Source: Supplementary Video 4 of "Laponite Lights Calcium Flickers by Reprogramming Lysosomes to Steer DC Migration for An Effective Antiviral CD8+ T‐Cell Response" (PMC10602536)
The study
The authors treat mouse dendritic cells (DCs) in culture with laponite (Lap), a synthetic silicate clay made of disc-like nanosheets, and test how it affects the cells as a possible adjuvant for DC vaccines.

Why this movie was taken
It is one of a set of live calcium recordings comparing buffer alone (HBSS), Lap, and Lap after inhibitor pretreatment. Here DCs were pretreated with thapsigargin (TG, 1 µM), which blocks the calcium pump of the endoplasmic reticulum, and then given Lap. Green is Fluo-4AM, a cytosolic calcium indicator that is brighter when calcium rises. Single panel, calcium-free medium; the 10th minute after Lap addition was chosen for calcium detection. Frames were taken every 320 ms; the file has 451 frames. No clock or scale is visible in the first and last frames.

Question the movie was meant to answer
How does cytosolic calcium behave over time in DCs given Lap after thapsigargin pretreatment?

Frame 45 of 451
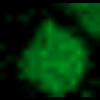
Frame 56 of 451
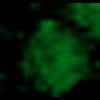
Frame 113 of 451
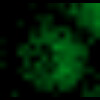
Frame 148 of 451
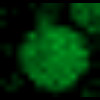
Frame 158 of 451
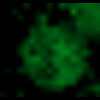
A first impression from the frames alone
Pulse height does not depend on the preceding wait, as in an all-or-none event. By the notes' measurements, every pulse reaches 1.96 to 2.03 times rest, although the waits between peaks range from about 16 to 33 seconds. A store that reloads slowly under SERCA block should give a smaller pulse after the short wait before frame 200. Equal heights suggest that release stops well before the store is empty, or that refilling is complete within 16 seconds. Dye saturation or display clipping could also hide differences in height.

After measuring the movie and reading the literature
Calcium pulses nearly, not exactly, equal in height
In one clay-treated dendritic cell given thapsigargin, six of six calcium pulses had nearly the same height after waits of about 16 to 33 seconds, yet height tended to rise slightly with the wait, and one cell cannot show whether its calcium store refills fast or is only partly emptied.

Two things stand against the finding as written. In the one cell recorded under thapsigargin, pulse height is not strictly independent of the wait: with six waits (one read from Fig 3e), detrended height rises with wait, r = 0.86, p = 0.033, about 0.4 % per second, and the left half agrees (p = 0.044; 0.047 after fading correction). The right half shows nothing (r = -0.07) and the fading-corrected whole cell is inconclusive (p = 0.37). Second, the tests that the mechanism needs cannot be run here: many cells, a calibrated dye, and proof that the pump is blocked.

What is seen is near-equality. Six of six pulses rise 55.7 to 61.1 grey levels above rest (CV 3.7 %) after movie waits of 16.3 to 33.0 s, with overlapping shapes. The ratio to rest is 1.91-2.14 and changes with region, so it is not a calcium value. The single pulse after a short wait is 6 +/- 3 % lower and 11 +/- 4 % smaller in area than its neighbours; artificial reductions of that pulse were recovered correctly, so a fluorescence deficit above about 12 % is excluded. Clipping and drift do not explain the result.

The Lap cell without thapsigargin also has near-equal pulses, seven of seven (CV 5 % detrended), with no consistent relation to wait: signs differ between halves (left area r = -0.78, p = 0.024; right area r = +0.70, p = 0.053). HBSS and BAPTA cells, one each, show no pulses. The paper's Fig 4m shows another near-equal train, but Fig S15a shows a damped, falling one. Equal height is therefore neither special to pump block nor general for Lap.

The cause is untested. If the dye is linear and each pulse empties the store, refilling would need a time constant of about 8 s or less; if release is partial, no rate follows. If the dye is 80-90 % occupied at the peak, the true calcium deficit could be 15-25 %, with limits of 29-42 %, and the bound fails. The two halves of the cell, unequal at rest, are equal at the peak, which keeps this open.

The paper plots the trace in Fig 3e without analysing height against wait in the text and figures read. Similar-amplitude spikes are known in mast cells, though thapsigargin abolishes them there; small depletion per spike is modelled in HEK cells. What is left as new is one inconclusive measurement in one cell. The useful next step is height against wait in the paper's other recorded cells.

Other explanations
1. Weak dependence on wait (about 0.4 %/s). For: a check p = 0.033-0.047 in three versions, low pulse at 16 s. Against: absent on the right side, p = 0.37 whole-cell after fading correction, mixed signs in the Lap cell. About 0.45; compatible with the main explanation.
2. Dye compression hides larger differences. For: left and right are 1.8-fold apart at rest but equal at the peak; no calibration in the Methods passage read. My calculation (simple one-site dye, F/F0 = 2, no background): at 80 % occupancy the observed 0.943 means 0.846 in calcium and the limit 0.882 means 0.714; at 90 % 0.75 and 0.576. So the 8 s bound fails if the dye is near its ceiling. Against: no plateau. About 0.3.
3. Display clipping: excluded, 0.02.
4. Thapsigargin incomplete, SERCA refills the ER. For: no depletion test found in the passages read; SERCA inhibitors abolish oscillations in other cells. Against: 1 uM normally suffices (established knowledge). About 0.35, independent of the equal heights.

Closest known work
PMC10602536 (source, opened): same trace plotted; no height-interval analysis found.
Nearest elsewhere: PMC12151228 (opened, passages): most RBL mast cells give many oscillations 'of similar amplitude' from baseline; differs: IgE/InsP3 driven, abolished by thapsigargin, run down in Ca-free solution.
PMC10754692 (opened, passages): HEK spike model with small store depletion per spike (mean 0.07) and slow replenishment (800 s); differs: ER, intervals rather than height.
PMC9861594 (opened, passages): lysosome-triggered oscillations in Ca-free medium without net ER release, but abolished by CPA.
PMC10938921 (not opened, title and opening only): calcium nanoparticles in DCs.
Left as new: only the height-against-wait measurement in one thapsigargin-treated DC, inconclusive.

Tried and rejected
Fixed-box measurement (false decline through drift); display ceiling; repeated frames; frame-wide flicker (neighbour -6.5 to +4.2 during pulses, mixed sign); long plateau. Corrected from my first version: I had stressed the neighbour-corrected whole-cell test (p = 0.54, five waits) and one Lap value, and had called the 8 s bound firm; all regions and the sixth wait are now reported and the bound is conditional on a linear dye.

